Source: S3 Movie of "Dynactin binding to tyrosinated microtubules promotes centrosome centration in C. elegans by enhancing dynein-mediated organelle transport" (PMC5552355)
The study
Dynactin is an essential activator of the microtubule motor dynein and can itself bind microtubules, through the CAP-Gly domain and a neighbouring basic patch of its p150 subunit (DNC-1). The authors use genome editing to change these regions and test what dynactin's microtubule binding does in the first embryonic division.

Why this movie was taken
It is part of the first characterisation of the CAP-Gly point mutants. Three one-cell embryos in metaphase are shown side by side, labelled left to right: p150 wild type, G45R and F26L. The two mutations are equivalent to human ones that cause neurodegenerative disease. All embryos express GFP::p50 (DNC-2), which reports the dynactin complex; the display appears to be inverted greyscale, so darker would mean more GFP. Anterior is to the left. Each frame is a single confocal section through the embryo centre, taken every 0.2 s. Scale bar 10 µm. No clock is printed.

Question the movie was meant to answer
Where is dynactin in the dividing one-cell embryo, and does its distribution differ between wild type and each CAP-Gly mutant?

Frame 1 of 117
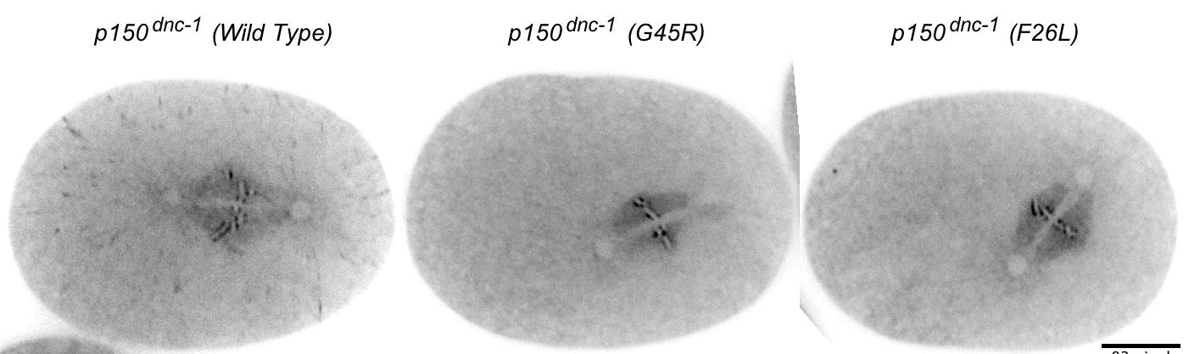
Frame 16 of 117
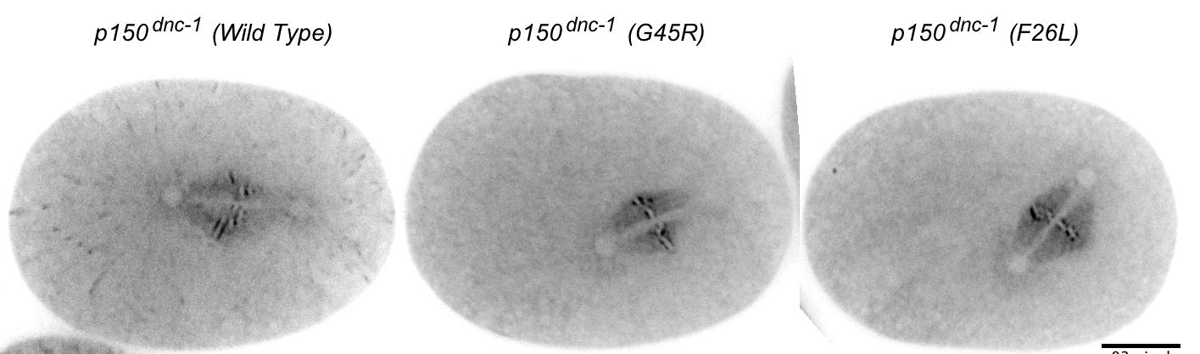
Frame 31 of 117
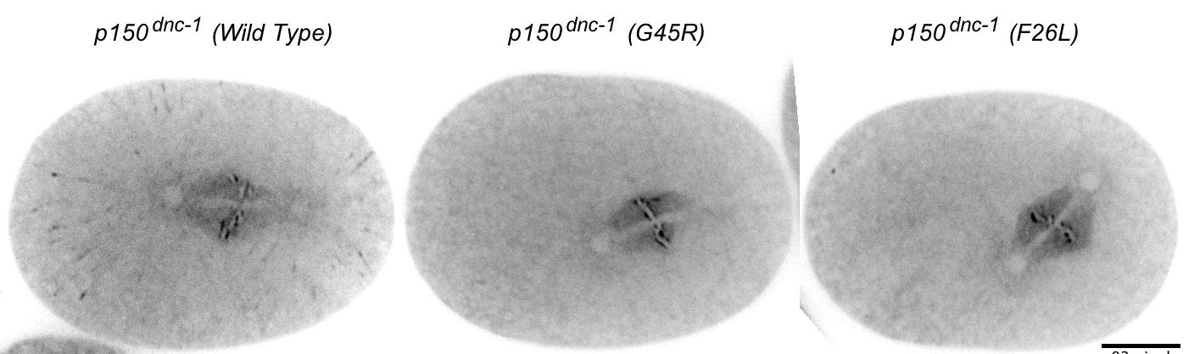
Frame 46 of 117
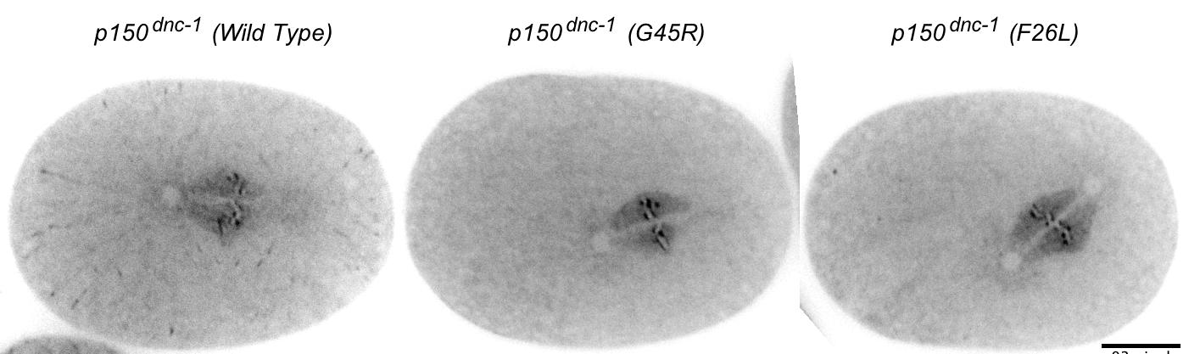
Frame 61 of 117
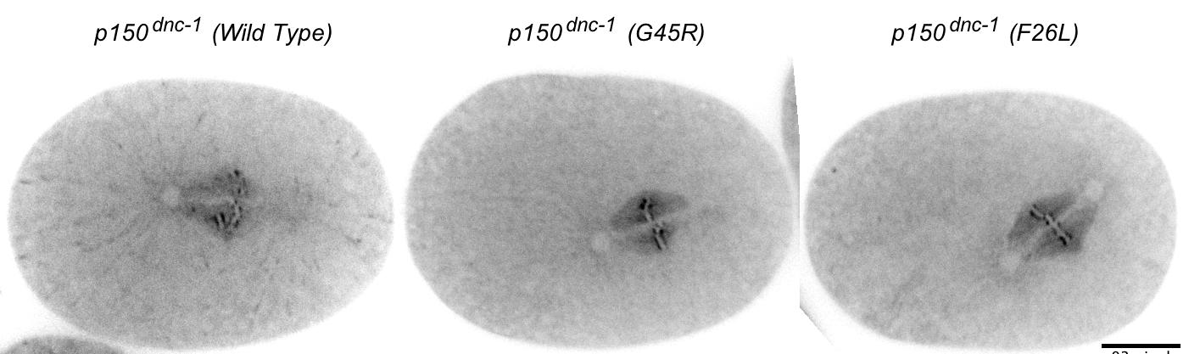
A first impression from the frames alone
F26L spindle rotates by pivoting around a nearly fixed anterior pole, without visible dynactin on microtubule tips. Seen: the spindle axis goes from about 53° to about 34° off the long axis in 23 s. The posterior centrosome moves about 3.5-4 µm, the anterior one about 1 µm, and pole separation stays near 14 µm. Established: dynein pulling on astral microtubules orients this spindle. Inference: net torque persists without visible tip tracking and acts mainly on the posterior aster. Rotation that normally finishes earlier therefore seems to be completed in metaphase. The unequal pole movement could come from stronger posterior cortical pulling, or from a fixed or balanced anterior aster. Depth tilt is a poor explanation because the projected length does not change.

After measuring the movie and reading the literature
Mutant spindle straightens late, mostly by its rear pole
In one worm embryo with a dynactin mutation, the tilted division spindle turns 19° toward the long axis in 23 seconds, with the rear pole moving more than the front one; the late straightening itself is already reported by the authors.

The tests that would establish the mechanism cannot be run here: no data remove cortical pulling during this late turn, there are no 3D tracks, and each genotype has one to three embryos. What follows is about movement, not cause.

The F26L spindle in S3 does rotate. Its axis goes from 54° to 35° off the long axis in 23 s, pole separation stays at 14.3-14.6 µm and the embryo outline is still. The posterior centrosome travels 3.6 µm and the anterior 1.4 µm. The anterior pole is therefore not fixed: the pivot lies a quarter of the way along the spindle (0.26; 0.25-0.29 under noise and trimming), and the spindle also slides along its own axis.

Dynactin comets are strongly reduced, about 36 to 7 detections per frame, and not obvious in the cortical view. They are not abolished: the authors measure 34% of control.

In the H2B/γ-tubulin movies, 5 of 5 CAP-Gly mutant embryos turn late. In 4 of those 5 the posterior pole swings further, with pivots 0.31-0.40 from the anterior pole; with S3 that is 5 of 6. Several measurements go against a general rule. S7 F26L gives 0.55 with a wide range. S7 G45R's fastest phase was led by the anterior pole, and its late phase was nearly central (0.48). The tyrosine-tubulin mutant gives 0.63. The wild-type embryo in S7 shows the same bias (0.36), so nothing here is specific to the mutation. The ebp-2(RNAi) embryo pivots at the anterior pole (-0.07), n = 1.

The late rotation is the authors' own result. The text says orientation recovers during prometaphase in all mutants; Fig 3D plots F26L falling from about 55° to under 10°, and Fig 5G and S8 Fig repeat it in related mutants. Wild-type spindles also finish turning after envelope breakdown. The paper already argues that cortical pulling does not need tip tracking. Figs 3E and 5H plot transverse pole positions from about 50 s before anaphase, for rocking.

What is left as new is the share of each pole in the turn. Greater posterior pull is known in this cell (at a later stage), and would be expected to drag the posterior pole further. A symmetric torque plus a sideways shift of the whole spindle fits the same tracks. That torque acts mainly on the posterior aster is inference from displacement.

Verdict: real motion, slightly misdescribed, a recovery already reported and plotted, with an unequal-pole detail seen in few embryos and shared by wild type.

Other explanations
(1) Symmetric torque about the spindle middle plus an independent sideways shift. For: mathematically the same motion; pivots range from -0.07 to 0.63 between embryos. Against: 5 of 6 CAP-Gly embryos lean the same way, though these are few. ~35%; not separable here.
(2) Anterior aster tethered or balanced. For: ebp-2(RNAi), n = 1, pivots almost at the anterior pole (-0.07, range -0.13 to -0.06, over 31°). Against: S3 F26L anterior pole moves 1.4 µm and no CAP-Gly embryo pivots at the pole. ~10%.
(3) Cell-shape constraint on an off-centre spindle near the posterior cortex: plausible, untested, overlaps with (1), ~20%.
(4) Depth tilt: pole separation constant within ~0.3 µm and centrosome contrast stable (30 to 26; 20 to 19). Tilt plus elongation could hide in a constant length, but would not make a 19° in-plane turn. Under 5%.
(5) Drift or tracking error: excluded by the outline and residuals.
(6) Residual tip dynactin suffices: not excluded; about a third remains. Only the double mutant (15%) and ebp-2(RNAi) argue against it, and both also rotate late.

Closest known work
PMC5552355 (source, opened): nearest. Same mutants, same late recovery, and single-embryo transverse pole traces; left over is only the share of each pole (pivot position).
PMC5071606 (passages opened): tracks both centrosomes in wild-type zygotes; metaphase orientation held near the axis (1.9 ± 6°), slow posterior movement; late rotation of misaligned spindles not seen in the passages read.
PMC2924899 (passages opened): fewer cortical pulling sites estimated in the anterior half at end of anaphase; supports posterior bias, different stage.
PMC6214656 (passages opened): local cortical LIN-5 can orient or rotate mitotic spindles; shows sufficiency, not that it acts here.
PMC13340844 (passages opened): zyg-8 mutants misorient in late anaphase; different defect.
PMC2686839 (abstract in search only): posterior enrichment of regulators.

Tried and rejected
First tracking run had start points offset by the frame label and was discarded. The first S6/S7/S8 tracker lagged fast poles and was replaced by candidate-based tracking checked on montages; mistracked last frames were trimmed. The WT and control retracks of a check were not checked on montages.
Pivot robustness was tested with added tracking noise and shifted endpoints: stable for S3 F26L, S6 F26L, S6 G45R and ebp-2(RNAi); moderately stable for S7 G45R (0.27-0.43), the G45R double mutant (0.22-0.40) and S7 WT (0.13-0.43); wide for S7 F26L (0.37-0.87), tba-1/2(YA/YA) (0.43-0.63, crosses the middle) and the ebp-2 + YA/YA embryo (-0.10 to 0.25); undefined for S6 WT and S8 control, which turn under 10°.
Tests that could not be run: 3D tracks, many embryos per genotype, cortical-force removal during the turn, normal early wild-type rotation as comparison (it overlaps with centration).

